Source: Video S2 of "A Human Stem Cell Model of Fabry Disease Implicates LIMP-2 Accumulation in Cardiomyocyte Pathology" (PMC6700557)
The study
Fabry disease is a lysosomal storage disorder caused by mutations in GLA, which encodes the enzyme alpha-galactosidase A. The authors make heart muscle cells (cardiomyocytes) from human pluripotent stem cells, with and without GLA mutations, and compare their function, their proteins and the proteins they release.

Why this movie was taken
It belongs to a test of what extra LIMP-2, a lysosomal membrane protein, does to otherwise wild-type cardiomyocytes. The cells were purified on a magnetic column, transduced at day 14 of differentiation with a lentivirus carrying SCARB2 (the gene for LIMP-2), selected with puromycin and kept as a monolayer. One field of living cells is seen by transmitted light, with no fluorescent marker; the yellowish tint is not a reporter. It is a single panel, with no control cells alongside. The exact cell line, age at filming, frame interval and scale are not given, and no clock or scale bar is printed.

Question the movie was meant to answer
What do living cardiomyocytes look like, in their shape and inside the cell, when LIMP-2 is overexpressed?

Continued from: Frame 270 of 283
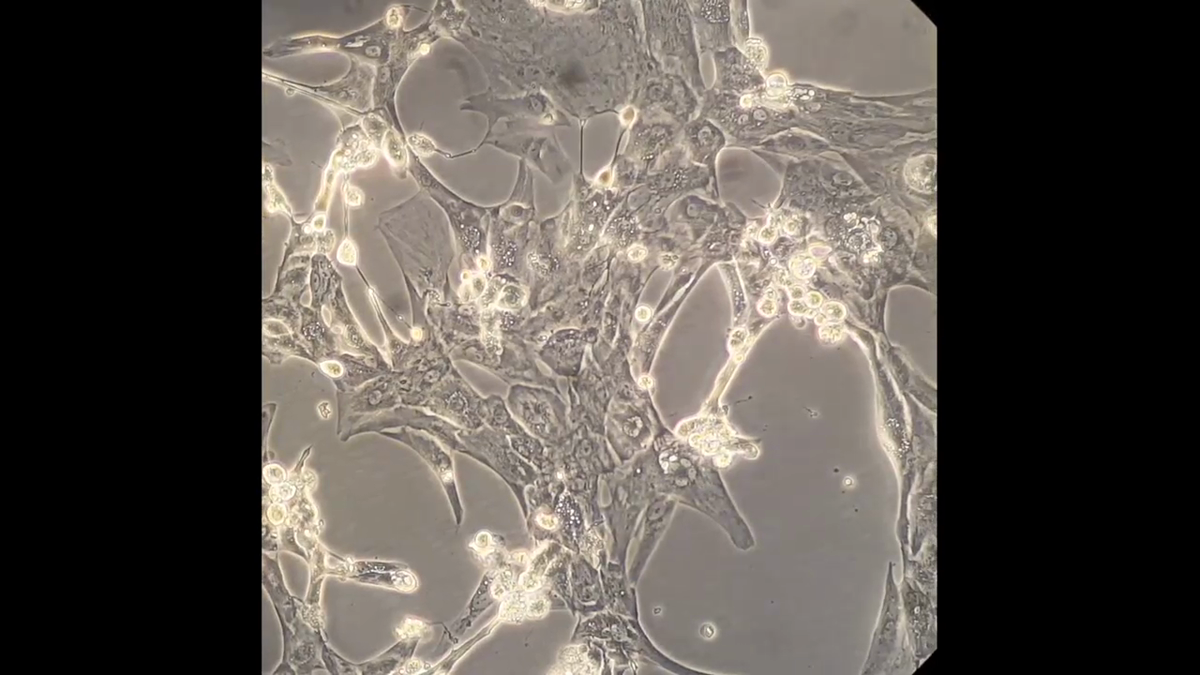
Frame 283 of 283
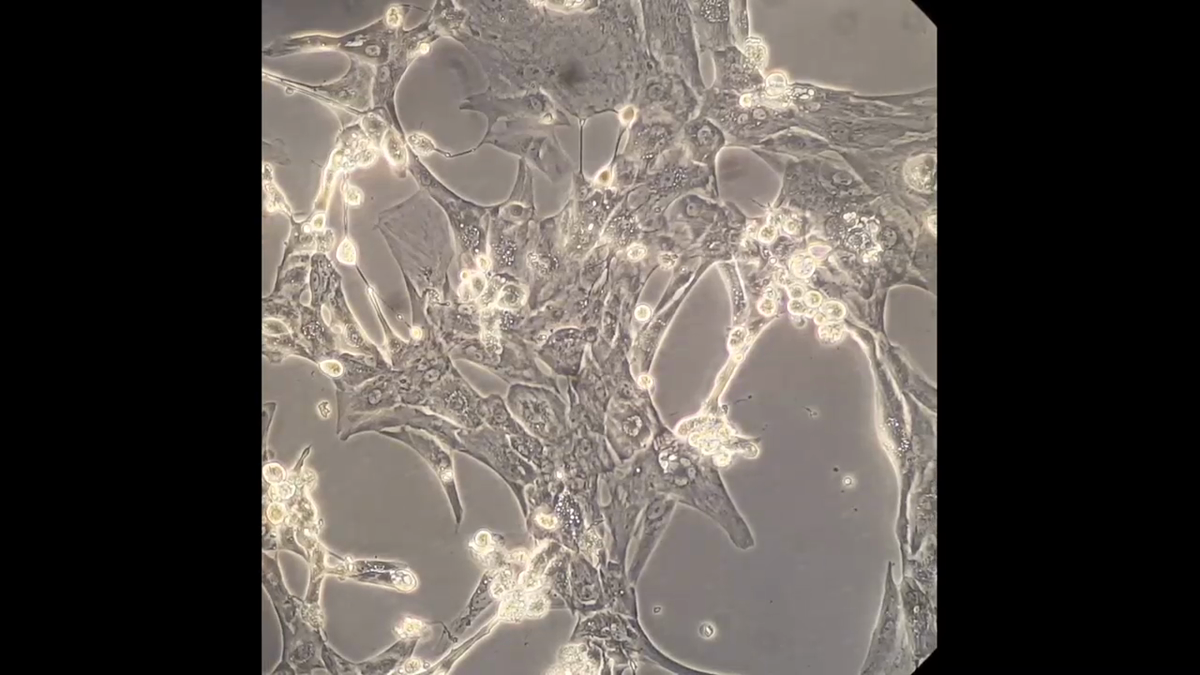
The attached cells stay at rest to the end of the movie. Cords, rounded clumps and the tissue edge at the far left shift by about as much as the loose debris, so this is drift, and the network keeps its relaxed geometry. The large vacuoles of the spread cell hold the same packing. This quiet does not mean that beating has stopped: the last contraction began near frame 234, and at the earlier spacing of 56-64 frames the next would fall after the recording ends.

Taken together, the movie shows a gapped but stable network that beats repeatedly and fairly regularly, with five contractions recorded, in which some spread cells carry perinuclear granules, refractile bodies or large clear vacuoles. Swollen endolysosomes under excess LIMP-2 would fit the clear vacuoles best, whereas some granules could be lipid. Lysosomal staining and matched, mock-transduced cells would be needed to establish identity and cause, since puromycin or transduction could also explain the gaps and rounded cells.

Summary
Cardiomyocytes contract when calcium released during an action potential lets cross-bridges shorten the sarcomeres; calcium reuptake and elastic recoil then restore their length. Here the cells form a gapped network of spread cells, tensed cords and attached rounded clumps, whose architecture holds from frame 1 to 283. The layer beats five times. One contraction is already under way at frame 1 and relaxes by about 25. Others start near frames 57, 115, 170 and 234 and have relaxed by about 85, 142, 197 and 260. Each shortens within about five frames, holds, relaxes more slowly and is followed by rest, so the rhythm is fairly regular, at 56-64 frames per beat. The quiet end is too short to show arrest. Most of the network moves, its parts starting within a frame or two, while loose debris does not. The unknown frame interval prevents a rate. Perinuclear granules, refractile bodies and large clear vacuoles persist in particular cells. The vacuoles crowd by a few per cent and reopen with the beats, without visible fusion or loss.

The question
The movie answers partly. It shows how this culture looks: spread and elongated cells in an incomplete, rhythmically contracting layer, with rounded cells attached. Inside, many cells carry perinuclear granules; one at the large gap's edge holds big clear vacuoles, and one beside the upper clump holds refractile bodies. Frames 108, 216, 260 and 283, at or near rest, show these best; frame 1 is too soft. Swollen endolysosomes would fit the clear vacuoles, as LIMP-2 overexpression enlarges endosome-lysosome compartments elsewhere (PMC5712522), but lipid or stress vacuolation remain possible. Another movie of this study shows a purified monolayer as a nearly continuous beating sheet, but it is filmed differently and is not a matched control. Without markers or controls, this movie cannot show that LIMP-2 caused the vesicles, gaps or rounded cells, or changed the beat.

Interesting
1. Vesicle load differs sharply between neighbours. Lentiviral dose, and so LIMP-2 level, may vary from cell to cell, or stress may. I am confident of the difference, not its cause. Staining LIMP-2, LAMP1 and neutral lipid together would show whether vacuole size follows LIMP-2 level in single cells, against empty-vector controls.

2. Straight, thin strands cross cell-free gaps, some joined to small rounded bodies, and survive all 283 frames (upper centre and left). They may be retraction fibres left as cells pulled apart, or thin cell bridges. Their persistence is clear, their identity a guess. Actin, tubulin and connexin-43 staining, with dye transfer, would distinguish them; laser cutting would test tension.

3. Deformation is uneven within each beat. The vacuole-bearing cell is drawn first toward the clump above it and then back toward the central mass, while its free tip stays anchored, and flat tissue in the upper centre hardly moves. Cells contracting with different time courses may pull passive or non-muscle neighbours. I am confident of the unevenness, which repeats from beat to beat, but not of which cells contract. Calcium imaging with traction microscopy, then troponin T staining, would show this.

